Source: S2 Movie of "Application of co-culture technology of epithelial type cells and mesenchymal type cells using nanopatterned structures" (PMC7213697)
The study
The authors culture fibroblasts (mesenchymal type) and keratinocytes (epithelial type) on ordinary flat dishes and on dishes whose surface carries regular nanopores (200 nm diameter, 500 nm deep, 500 nm between pore centres), and compare how the cells behave. The pores are far smaller than a cell.

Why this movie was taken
It is the nanopattern condition for fibroblasts cultured alone; a companion movie shows fibroblasts on a flat dish, and two others show keratinocytes on each surface. Cells were seeded at 100,000 per 35 mm gelatin-coated dish in medium with 10% serum and, after attachment, followed for 72 h on a Lumascope 720 live microscope. Single panel of transmitted-light images with black side bars; no fluorescent marker is described, so colour tints carry no stated meaning. No clock, scale bar or label is visible in the first and last frames; the frame interval and the exact time span of the file are not given. The fibroblasts are probably mouse, but the paper does not state the species for this movie.

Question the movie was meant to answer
How do fibroblasts on the nanopatterned surface behave over time, in number, shape, division and movement?

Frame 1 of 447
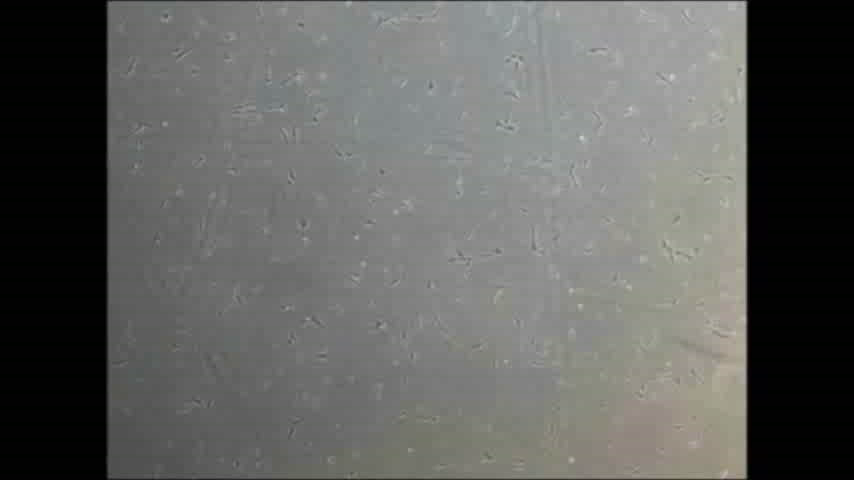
The system is a sparse population of fibroblasts, mesenchymal cells that normally live singly in matrix and crawl rather than form sheets. Each grips the gelatin coat through integrins clustered in focal adhesions. Actin polymerisation pushes the front forward while actomyosin contraction pulls in the rear, and serum growth factors drive both migration and division. The nanopores here are far smaller than a cell but similar in scale to a small adhesion. They interrupt the area on which integrins can cluster, so they could limit adhesion growth, spreading and the signals that permit cell-cycle entry. In other work, the effect of such patterns varies with pore size and cell type. Following number, shape, division and movement tests what happens here.

At the start the cells have attached and are well separated, with most of the surface unoccupied, so contact inhibition should be weak. Many have already polarised into short spindles, some with thin processes, and they point in no shared direction, which suggests the pore array is not imposing an axis. Others are compact, bright and round, because thick cells refract more light; these are probably still spreading, though mitotic, dying or loosely attached cells would look the same. A few lie in small groups, but there is no continuous layer. One frame cannot show movement or division.

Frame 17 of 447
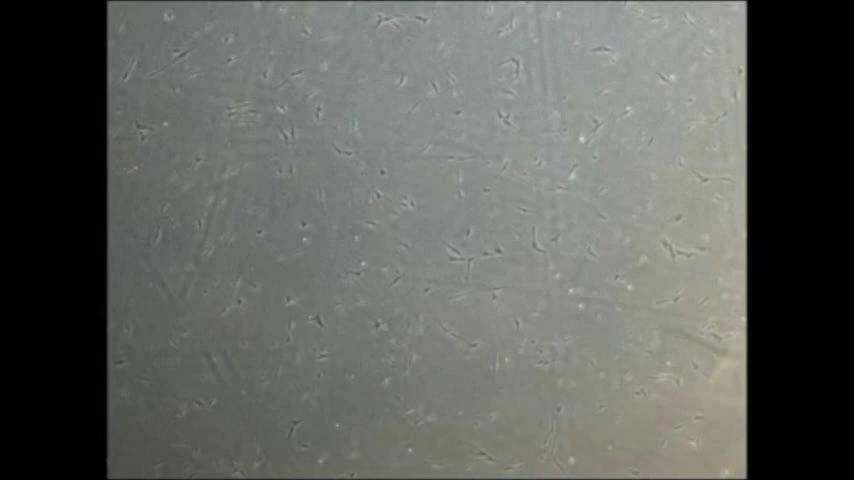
The fibroblasts are mainly spreading and polarising in place, with little net travel so far. Several that were short or compact are now longer spindles or have drawn out angular corners; one near the upper left trails a long process, with a short cell lying against it, and one left of centre has become broad and three-pointed. Actin-driven protrusions are probably finding new adhesion sites while contractility pulls the body taut between them, so the nanopores do not prevent anchorage or elongation. Most recognisable cells and small groups stay within about a body length of where they began, and their long axes still point in all directions.

Many bright round bodies have kept exactly the same place and shape, which weakens my earlier guess that such bodies were cells still spreading. They may be poorly attached or dying cells, but debris stuck to the dish would look the same, so they should not be counted as rounded fibroblasts. No division can be followed. More cells are discernible now, but the image has also sharpened, so this is not evidence of proliferation.

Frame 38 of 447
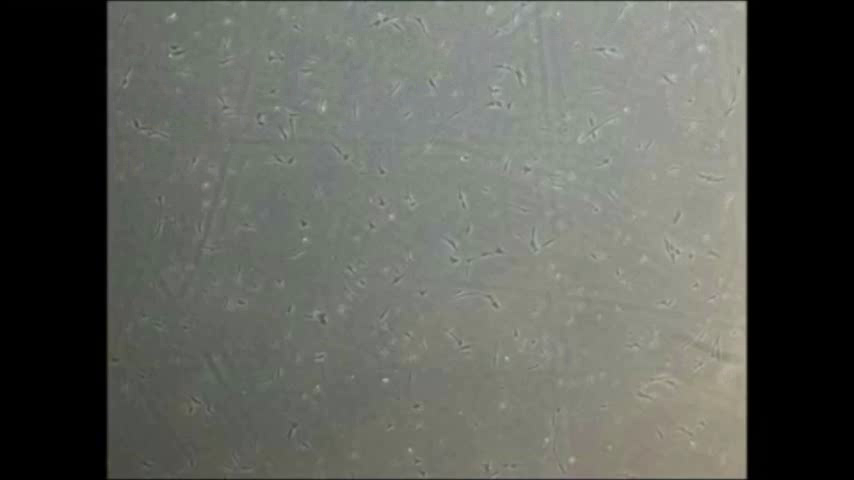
The fibroblasts have moved from mostly spreading in place to visible rearrangement, shifting and reshaping as individuals. The tight set of parallel cells in the upper left loosens: one neighbour separates to the right, and fewer remain at the original site. Below them, a close pair swings into a shallow V. Near the upper-left edge, the long spindle withdraws its trailing process about midway and shortens beside the small cell that already lay against it. The resulting compact pair is therefore rear retraction next to a neighbour, as old adhesions release, and not a division. Adhesions on the nanopores therefore seem able to turn over, letting cells pull free and rebuild. Contacts in the central branched group also change, consistent with transient mesenchymal contacts.

Some cells hardly move, including a dark compact cell with a bright round neighbour left of centre. Elsewhere bright round profiles disappear and others appear, so rounding is not one fixed state; mitosis, detachment or reattachment could each contribute. Density is not clearly higher, and orientations remain mixed. Most rearrangement comes late in the interval, although uneven frame timing could exaggerate that.

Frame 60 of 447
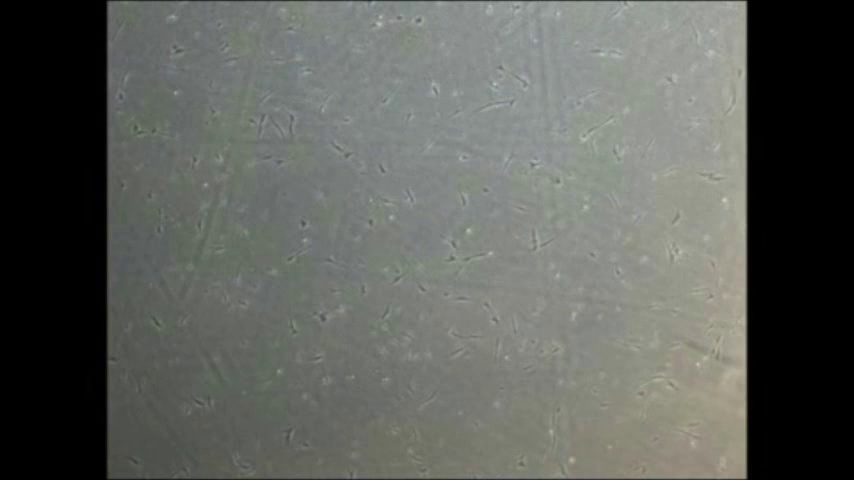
The fibroblasts continue to remodel, and elongation and retraction are going on side by side in different cells. In the upper left, a compact cell beside a V-shaped pair draws out into a spindle early in the interval, leaving three long cells standing in a zigzag. The shallow V below them straightens until its two cells lie nearly end to end. Near the upper centre, a compact cluster gives way to one long spindle. Actin-driven extension and new adhesion probably power these changes, so the nanopores still allow full elongation.

Other cells shorten: the elongated group at the top edge becomes compact, refractile bodies, late and fairly quickly. Adhesion release is likely, but mitotic rounding is possible and no daughters are yet seen. A long curved profile near the centre resolves into two separate ones, fitting neighbours parting or a process withdrawing as well as division. The dark compact cell left of centre and its bright neighbour still barely move. Neither density nor common alignment clearly increases.

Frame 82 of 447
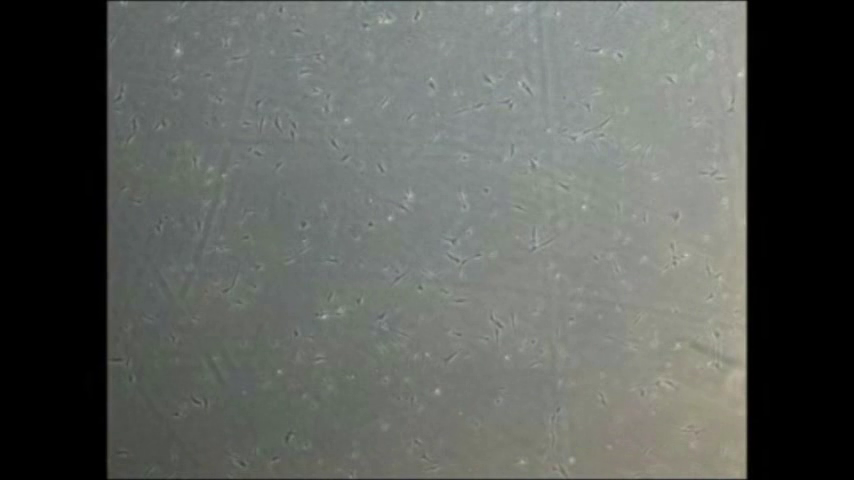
The fibroblasts keep cycling between extension and retraction, and more neighbours are now separating. In the upper left, the three long zigzag cells shorten and part, with small profiles now beside them, and the end-to-end pair below pulls apart. Contractility releasing trailing adhesions would explain this and again implies that adhesions turn over on the nanopores.

Extension continues elsewhere. Left of centre, a compact cell puts out a long, thin process midway through the interval and keeps a spindle shape, while a group near the left edge changes from short bodies to slanted spindles. The long spindle at upper centre is replaced by a chain of shorter profiles. Division could do this, but so could retraction or neighbours arriving, and no rounding followed by cleavage can be traced.

The branched cluster below centre-left becomes strongly refractile while keeping processes, so its cells are probably contracting and thickening rather than simply detaching. The dark compact cell remains fixed. Profiles look somewhat more numerous, but fragmentary contrast prevents a claim of growth, and no shared axis emerges.

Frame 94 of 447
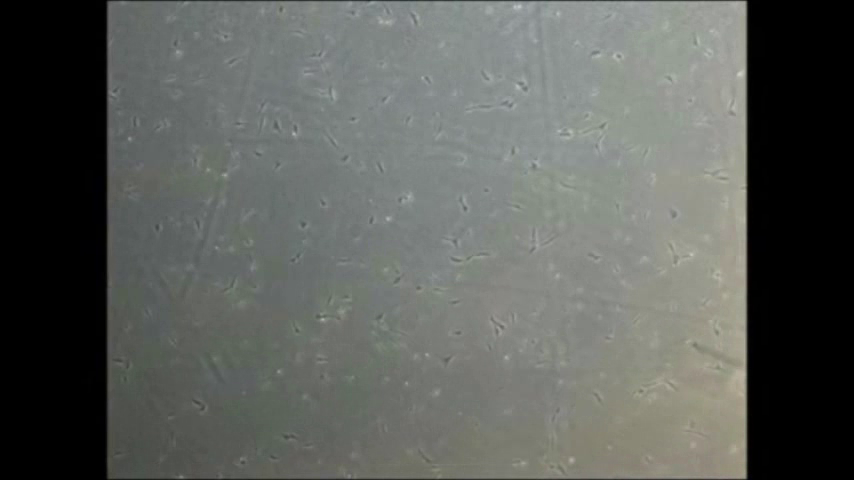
The fibroblasts are mostly rearranging contacts and reshaping locally, with few covering much ground. Near the right edge, an angular, elongated cell pulls in early in the interval and stays a compact, refractile cluster. Rapid loss of adhesion and cortical contraction would do this; it may be mitotic rounding, but no cleavage or separating daughters are visible.

Elsewhere cells extend or join end to end. In the lower right, two neighbours become linked into a chain that persists, and at upper centre the short profiles become a longer, nearly continuous line, so their earlier shortening did not mark lasting separation. A slanted spindle below centre becomes three-pointed, probably by putting out a competing protrusion before reorienting. The branched cluster below centre-left loses much of its brightness, consistent with its contraction being reversible.

The three-armed group right of centre and the dark compact cell hardly move, so motility is uneven. Density and alignment do not clearly change.

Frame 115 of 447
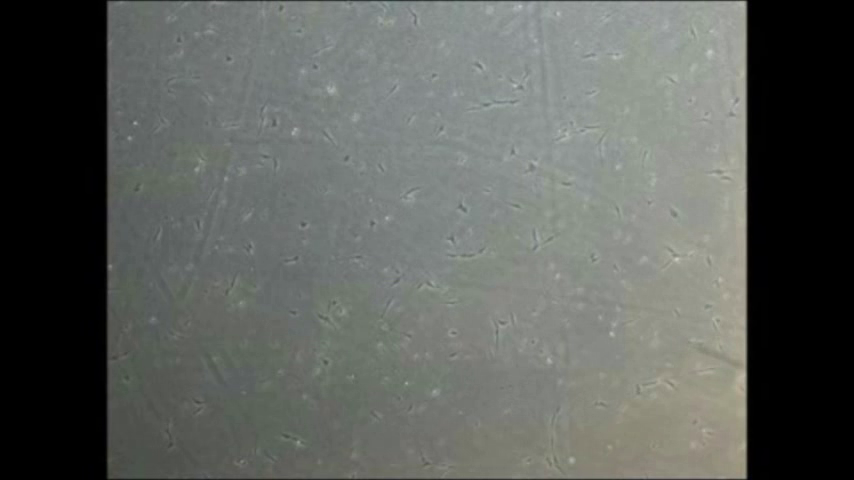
The fibroblasts are now re-spreading and elongating as well as retracting, so rounding on the nanopores is reversible in at least some cells. Near the centre, a refractile cluster gives way late in the interval to a slender spindle. Toward the upper right, a round cell beside a short one flattens, leaving two thin profiles end to end. Renewed actin protrusion and integrin anchorage probably drive this. Flattening after mitosis is an alternative, but no cleavage is seen.

Below and right of centre, a short V-shaped pair draws out a long process. Close to the right edge, a three-armed group swaps an upright arm for one reaching down and left while its junction brightens and stays put, suggesting cells pivoting around a contracted hub.

Below that group, a small cell becomes bright and compact and ends as two adjacent bright points; this could be division, but also blebbing or detachment. The dark compact cell left of centre stays fixed. Density is not clearly higher, and no common axis appears.

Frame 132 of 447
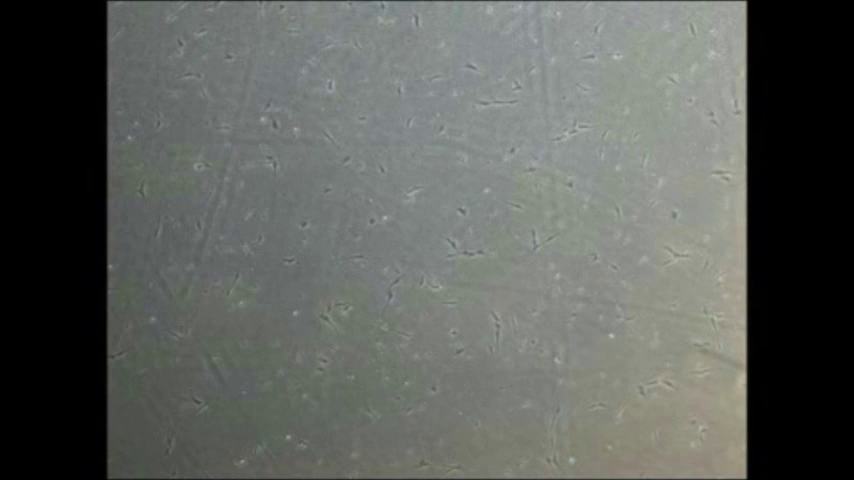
The fibroblasts keep trading adhesions locally, and an apparent doubling turns out to be two neighbours. Low and left of centre, a compact dark cell has a small bright body beside it. Late in the interval that body loses its brightness and flattens into a short dark profile, so two roughly parallel cells lie side by side. The second cell was there before the pair appeared and the dark cell never rounded, so this is re-spreading by a neighbour rather than cytokinesis. The two bright points near the right edge reduce to one, which weakens division there.

Below centre, an inverted-V pair separates late into two short cells, while nearby a thin spindle gathers a thicker body toward its upper neighbour, probably as contractility pulls the cell body forward. Right of these, a sideways cell swings into line with the upright one below it. Near the lower centre, a bright round cell gives way to a small dark profile, consistent with re-spreading, though detachment beside another cell would look similar.

The long-fixed dark cell left of centre still does not move, and orientations remain mixed.

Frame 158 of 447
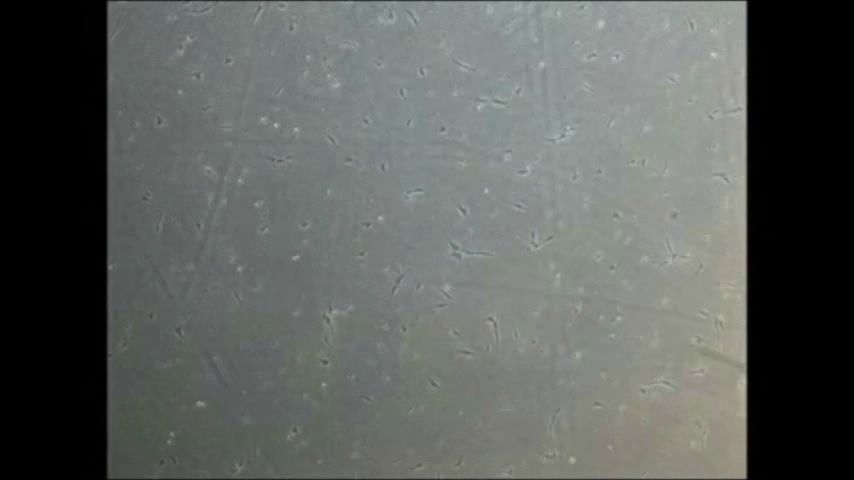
The fibroblasts are still cycling between spread and rounded states in place. In the lower left, an angular cell or close pair pulls in early in the interval and stays a compact, refractile body to the end. Adhesion release with cortical contraction fits, and this long rounding without visible daughters favours poor adhesion or dying over mitosis. In the upper left, by contrast, a small dark cell rounds up early, stays bright for about 15 frames and then flattens again as one cell, so rounding followed by re-spreading does not by itself mean division. In the lower left, a small bright body gives way early to a dark, flatter profile that persists, probably by re-anchoring. Low and left of centre, the flattened neighbour fades again, leaving the compact dark cell alone.

Some remodelling is later. Near the centre, the upper cell closes onto its neighbour, forming a compact hub with one long process, while the three-armed group near the right edge regains an upright arm around its bright junction. Contractile pulling and renewed protrusion would explain both. Many cells hold position, and neither density nor shared alignment clearly increases.

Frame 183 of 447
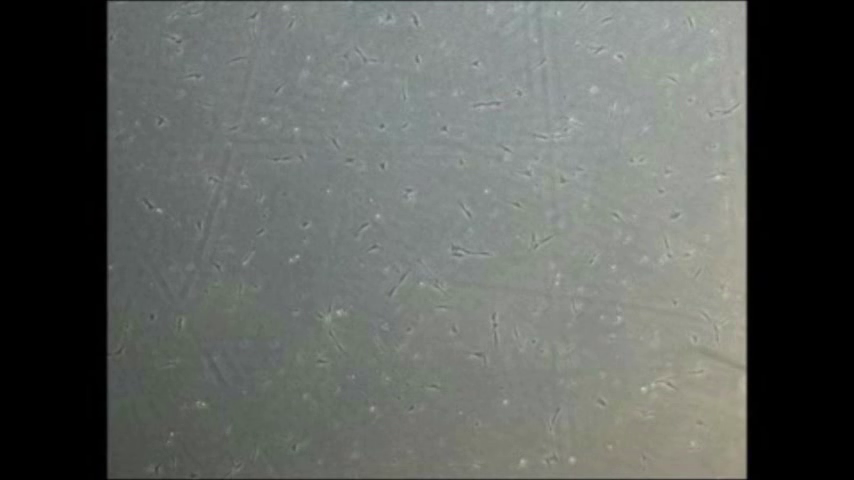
The fibroblasts now tilt toward spreading and elongation, with more compact cells extending than spindles pulling in. In the upper left, a compact cell becomes a slanted spindle, and a refractile cluster gives way to a flatter, darker one. Left of centre, two compact cells are replaced by short spindles about midway, and right of centre another gradually tapers. Actin protrusion anchored by new adhesions probably drives this, so these cells had not permanently lost the ability to spread on the nanopores.

Below centre, the curved cell and its neighbour become a straight upright line with a thick middle, fitting either one taut cell or two in register. Near the right edge, short neighbours lengthen into a linked arc, while the three-armed group loses its sideways arm. In the lower right, one end of a curved chain rounds and brightens from midway onward, probably by releasing adhesions; no daughters appear. The branched cluster below centre-left stays bright above as a slender process extends below.

Long axes remain mixed, and the extra visible spindles reflect shape change at least as plausibly as proliferation.

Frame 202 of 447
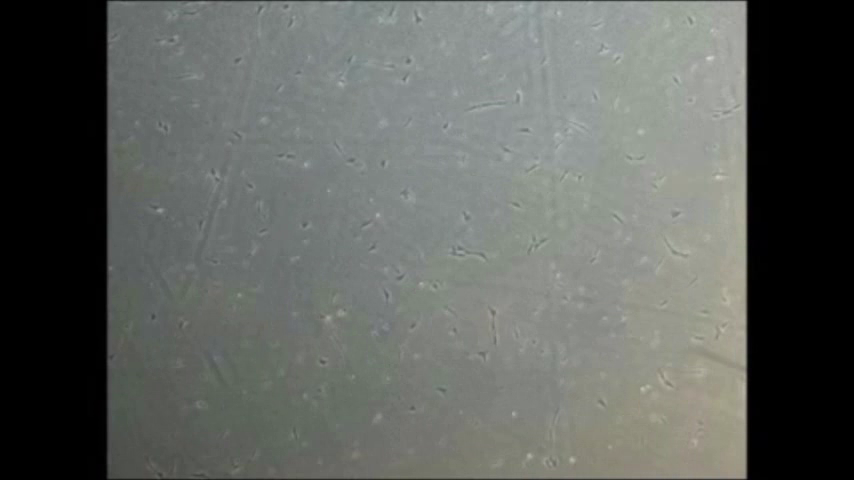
The fibroblasts have swung back toward retraction, mainly at the centre and upper left, while a few neighbours lengthen. Near the centre, a slender spindle becomes a compact body. Below it, a long slanted profile that was already two thick bodies joined by a thin waist comes apart late, after its lower body has become triangular. That makes it two cells losing end-to-end contact, not one cell dividing, and nothing rounds beforehand. Contractility releasing end adhesions is the simplest explanation.

Below centre, the upright line that was thick in its middle now has its body at the top and a thin tail beneath, consistent with a cell body being hauled forward, though it travels little. At upper centre, the end-to-end chain lengthens midway and a compact neighbour becomes upright beside it; toward the right edge, another cell draws out into a long bend. The branched cluster stays refractile, so its cells remain contracted, while its lower process lasts most of the interval and becomes faint only at the end. The dark compact cell left of centre stays fixed, and neither density nor alignment clearly increases.

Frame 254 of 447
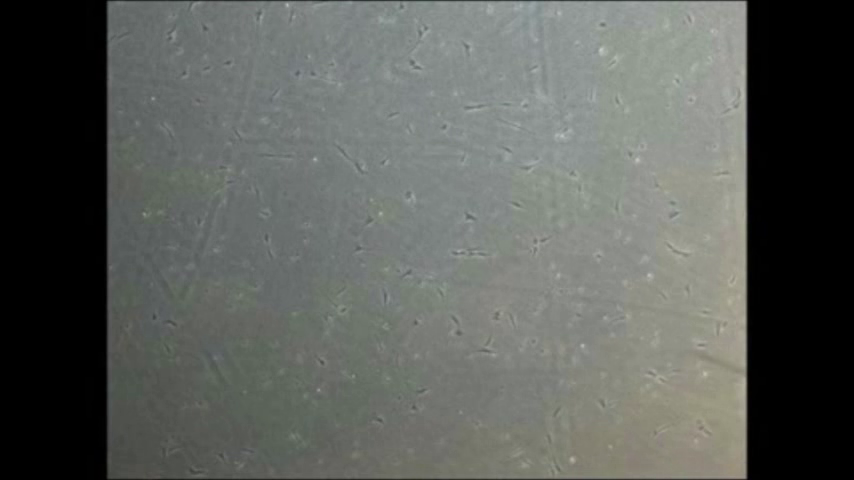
The fibroblasts are now relocating as well as reshaping, and some elongate while others contract. The dark compact cell left of centre, fixed for so long, turns round and refractile within a few frames near the start of the interval. It stays at its site as a bright body that slowly fades. No daughters appear and it does not flatten again, so loss of adhesion or death fits better than mitosis.

Toward the right edge, a cell draws out into a slender spindle midway, then its compact body lies beside the triangular cell below it. That sequence makes arrival of a neighbour likelier than division for the resulting pair. Nearby, a slanted spindle swings upright, probably by replacing adhesions at one end before the other. Above them, a curved cell gives way early to a bright, compact body that persists. A small dark profile lies next to it by the end, but without a visible furrow this could be re-spreading, a neighbour or division.

Left of upper centre, two short cells become one long slanted profile and stay that way, while a short pair becomes a straight line; elongation or end-to-end contact fits both. Below centre, the taut upright line breaks up. Density is not clearly higher, and orientations stay mixed.

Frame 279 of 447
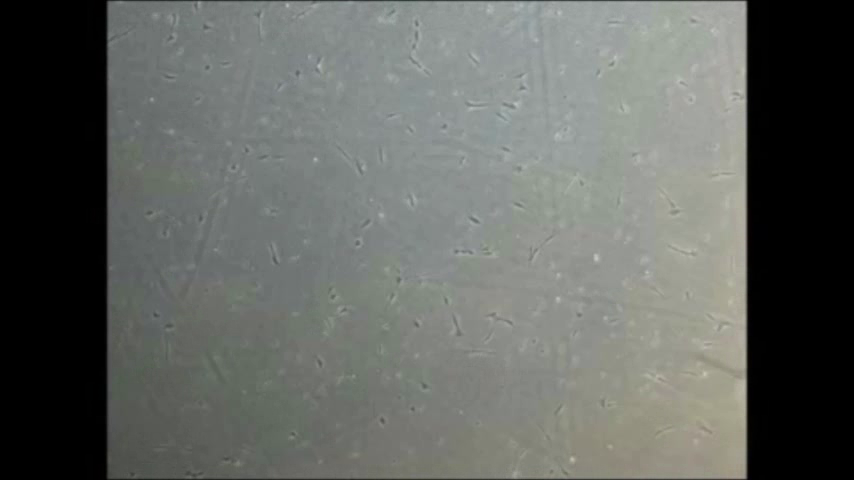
The fibroblasts are still exchanging compact and elongated states, with extension more prominent around the centre. Right of centre, the long-lived three-armed group resolves midway into one long slanted line with a small fork at its lower end, so it is more likely neighbours lining up end to end than one cell whose side arms withdrew. Below centre, a short, thick pair gives way midway to a long slanted profile, while two neighbours beside it join into a shallow arc. Toward the right edge, the triangular cell gains a long upper process or meets a neighbour end to end.

Contraction continues nearby: left of centre, an angular cell ends round and compact, and at upper centre the long horizontal profile shortens as several short ones appear beside it. Arrivals, separation or division could explain these, but no cleavage is visible. In the lower left, a curved cell shortens while the cell beneath becomes a thin upright process. Left of centre, two separate short cells draw together and by the end lie against each other as a narrow wedge. Both were present at the start, so their side-by-side outlines are contact, not division. Neither proliferation nor common alignment is established.

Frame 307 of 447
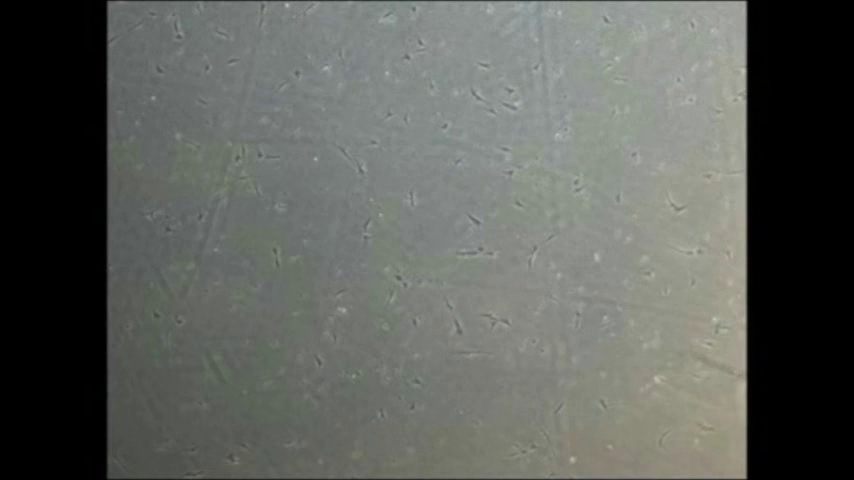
The fibroblasts are remodelling around short-range contacts, with contraction and re-spreading in different cells. In the lower left, one of two compact neighbours pivots from sideways to upright midway, shifts slightly away and rounds up, while the thin process below it fades. Tension released on one side before the other would explain the pivot. Left of upper centre, a round refractile body gives way midway to slender upright profiles, and near the centre another round cell is replaced by a flatter, upright one. Renewed protrusion and anchorage probably drive both, so rounding remains reversible this late.

At upper centre, the long chain breaks into short, scattered cells, as transient mesenchymal contacts would. Below centre, an arc becomes a branched star, probably through competing protrusions or a neighbour's arrival. Below centre-left, a compact dark body changes late into two short dark lines with a bright strip between them. They never separate, so the two edges of one thickened, elongating cell explain this at least as well as division.

Toward the upper right, small patches of fine, mottled texture begin to form. They do not look like spindle cells; very thin cells, shed debris or matrix, or a growing contaminant are all possible, and nothing here identifies them. Neither density nor alignment clearly increases.

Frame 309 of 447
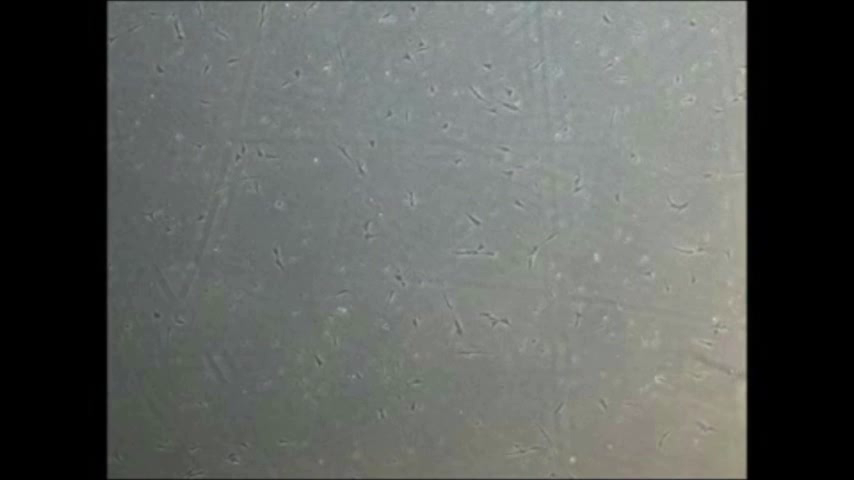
Over this very short step, the fibroblasts mostly hold their positions and adjust their shape locally, so most adhesions on the nanopores outlast the interval while individual protrusions remodel faster. In the lower left, the cell that had pivoted and rounded up begins to flatten into a short sideways profile, so that rounding was probably a brief loss of spreading rather than detachment or death. Its compact neighbour stays put.

In the left half, a slender slanted process shortens abruptly within a frame and then holds, as it would if its far adhesions let go together, while a nearby refractile cell stays in place and shows as a clearer bright ring, consistent with a rounded, weakly spread cell. Below them, an upright profile lengthens slightly and looks more kinked at its narrow waist. This is probably the pair of neighbours that had drawn together, lying end to end, and no furrow marks division.

The central spindles, the branched star and the mixed orientations persist, with no measurable gain in number.

